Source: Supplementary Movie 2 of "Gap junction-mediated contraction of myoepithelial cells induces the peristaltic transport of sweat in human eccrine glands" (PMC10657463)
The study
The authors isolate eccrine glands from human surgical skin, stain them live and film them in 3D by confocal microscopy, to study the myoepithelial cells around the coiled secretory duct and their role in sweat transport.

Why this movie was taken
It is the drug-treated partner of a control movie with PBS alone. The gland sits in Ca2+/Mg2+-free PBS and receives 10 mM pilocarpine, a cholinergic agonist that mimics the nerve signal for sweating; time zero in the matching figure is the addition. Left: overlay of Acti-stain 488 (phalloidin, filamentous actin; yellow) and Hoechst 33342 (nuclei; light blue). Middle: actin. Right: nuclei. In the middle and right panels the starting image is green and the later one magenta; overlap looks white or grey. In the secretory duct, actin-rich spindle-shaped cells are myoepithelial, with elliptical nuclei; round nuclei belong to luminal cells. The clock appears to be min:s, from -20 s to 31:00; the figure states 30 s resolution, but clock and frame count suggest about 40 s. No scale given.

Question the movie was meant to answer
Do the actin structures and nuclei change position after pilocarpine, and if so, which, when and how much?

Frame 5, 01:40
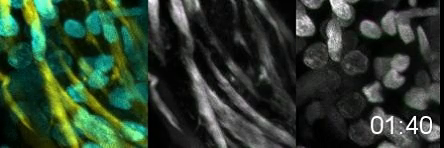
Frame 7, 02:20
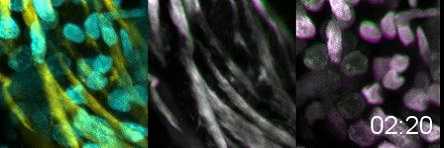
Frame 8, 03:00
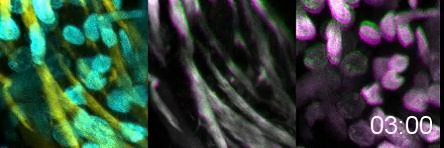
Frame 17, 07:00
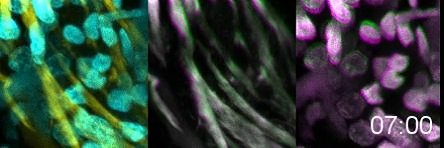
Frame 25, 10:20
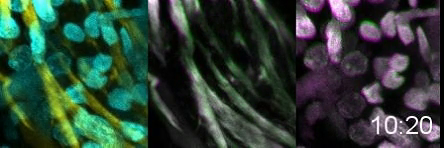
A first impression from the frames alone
A fast, graded pull along the tube unwinds over ten minutes with the drug still present. Frames: little moves until about 1:40. The upper nuclei then shift inward, mostly by 3:00, peak near 4:20 and are almost back at 14:20 with no visible washout. Displacement is largest at the upper end of the field and falls off along the strands, and several nuclear pairs draw closer, so rigid drift cannot explain it. Luminal nuclei are carried with the strands. Knowledge: muscarinic agonists raise Ca2+ and can activate myosin. Inference: a transient myoepithelial pull whose tension fades through store depletion or receptor desensitisation. A tilt of the tube could mimic part of it. The roughly constant return rate suggests that decaying tension, more than passive recoil, sets the pace.

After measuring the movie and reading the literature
Drug-triggered sweat gland squeeze fades within fifteen minutes
In one filmed human sweat gland, pilocarpine is followed within about two minutes by nuclei drawing together by a few per cent and then, over about ten minutes, moving back, a rise and fall that the paper already reports for other glands.

What cannot be settled comes first. These files allow no three-dimensional tracking, calcium signal, second dose or washout, so why the pull fades is untested, and an out-of-plane tilt is not excluded.

What is seen is real. In this one gland, nuclei hold still until 1:40, then the upper field is drawn downward. The oval nucleus covers about 88% of its 5.9-pixel excursion by 3:00 and peaks at 4:20. Eleven of 13 nuclei move more than a pixel, including round luminal ones, and the shift fades toward the bottom. By 14:20, 13 of 13 are within 0.7 pixel of their starting height. In-plane rigid motion does not fit: 53 of 78 nuclear pairs draw closer by over a pixel, one parts. Strands in the upper field move with them. A fast step is absent in two of two controls, PBS and atropine.

Transient muscarinic contraction is the best reading, at about 70%. Several measurements go against it or narrow it. All 13 nuclei brighten as they move, and edges soften in six of six checked, while mean actin does not brighten. PBS and atropine glands lack this brightening and movie 3 has it, so arrival of liquid alone is a poor account and a depth component stays open. Strain along the strands (-4.0%) and across them (-2.0%) has overlapping intervals, so a pull specifically along strands is not shown. Of three other pilocarpine movies, one shows a clean fast step with about two thirds recovery, and none returns to baseline.

The first reader's rate argument fails. A line beats decay to zero in 10 of 10 fitted nuclei, but a curve with a free end point does as well or better in all 10, and drift contributes. Nor is 14:20 a resting point: five of 10 nuclei pass their start by over a pixel. Three of 13 jump over three pixels at 24:20, yet actin shows no such jump in five of five regions.

The core is in print. Fig. 3c shows this field displaced at 2'40" and nearly realigned at 12'20". The text and Fig. 6c give peak shortening at about five minutes and return over the next twenty; Fig. S1c plots lengths above the start. The authors saw no length change in thick-striped regions. I did not open the CMDR movies behind those plots. Little is left as new: a strain estimate and local late jumps, in one gland.

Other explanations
1. Out-of-plane tilt or depth shift as main cause, about 20%, and likely a contributor. For: softer edges and brighter nuclei in step with displacement; tilt foreshortens spacing, so affine shrinkage alone cannot exclude it. Against: mean actin does not brighten; atropine gland lacks the step.

2. Mechanical effect of adding liquid, about 5%. For: clock accuracy and arrival time are uncertain. Against: PBS gives no such shift (1 of 1); addition is marked at 0:00, about two minutes earlier.

3. Slow drift: not the onset, but contributes later. Control median drift reaches 2.4 px in x with 0.46 px nonrigid; atropine reaches 2.4 px, nonrigid 1.1 px, at another magnification.

4. Secretion swelling the tube, contributing to return and overshoot: untested, no lumen visible here.

5. Phototoxicity or phalloidin damage causing force loss: untested in this gland; actin signal falls to about half by 31 min. Against: CMDR glands without phalloidin relax too.

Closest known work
Nearest opened paper: PMC10657463 (source). Same: pilocarpine shortening at about 5 min and return, with over-elongation in Fig. S1c. Differs: CMDR stain, KRS, spans between chosen points. Left as new: only a strain estimate for this field and the local late jumps, one gland each.

PMC12061121 (passages found by keyword): acetylcholine Ca2+ signals in isolated human glands, weaker second response with exhaustion or desensitisation suggested; presumed myoepithelial cells largely unchanged. Not mechanical in those passages.

PMC8741770 (keyword passages): contraction as background only.

PMC8626846 (not opened, search opening only): oxytocin, PLC and Ca2+ in lacrimal myoepithelial contraction.

Sato's strain-gauge studies are cited by the source and were not available to open. Seven of ten searches were used.

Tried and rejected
In-plane drift or rotation as cause: rejected. Constant return rate: not secure, a curve with free end point does as well or better in 10 of 10; its asymptotes are often implausible, so no rate law is claimed. Contraction specifically along strands: not established, intervals overlap. Whole-field refocus: not excluded. First tracker hit its search limit for the oval nucleus and lost a dim nucleus in frame 1; the second tracker still fails there (correlation 0.52). Return in movies 4 and 6: none seen (medians grow to 52 px, and to 8.5 px at half size), saturated nuclei. A final script (jump sizes, brightness-displacement correlation, rank test of the gradient) and a last look at the peer review file were refused for lack of calls; nothing from them is used.

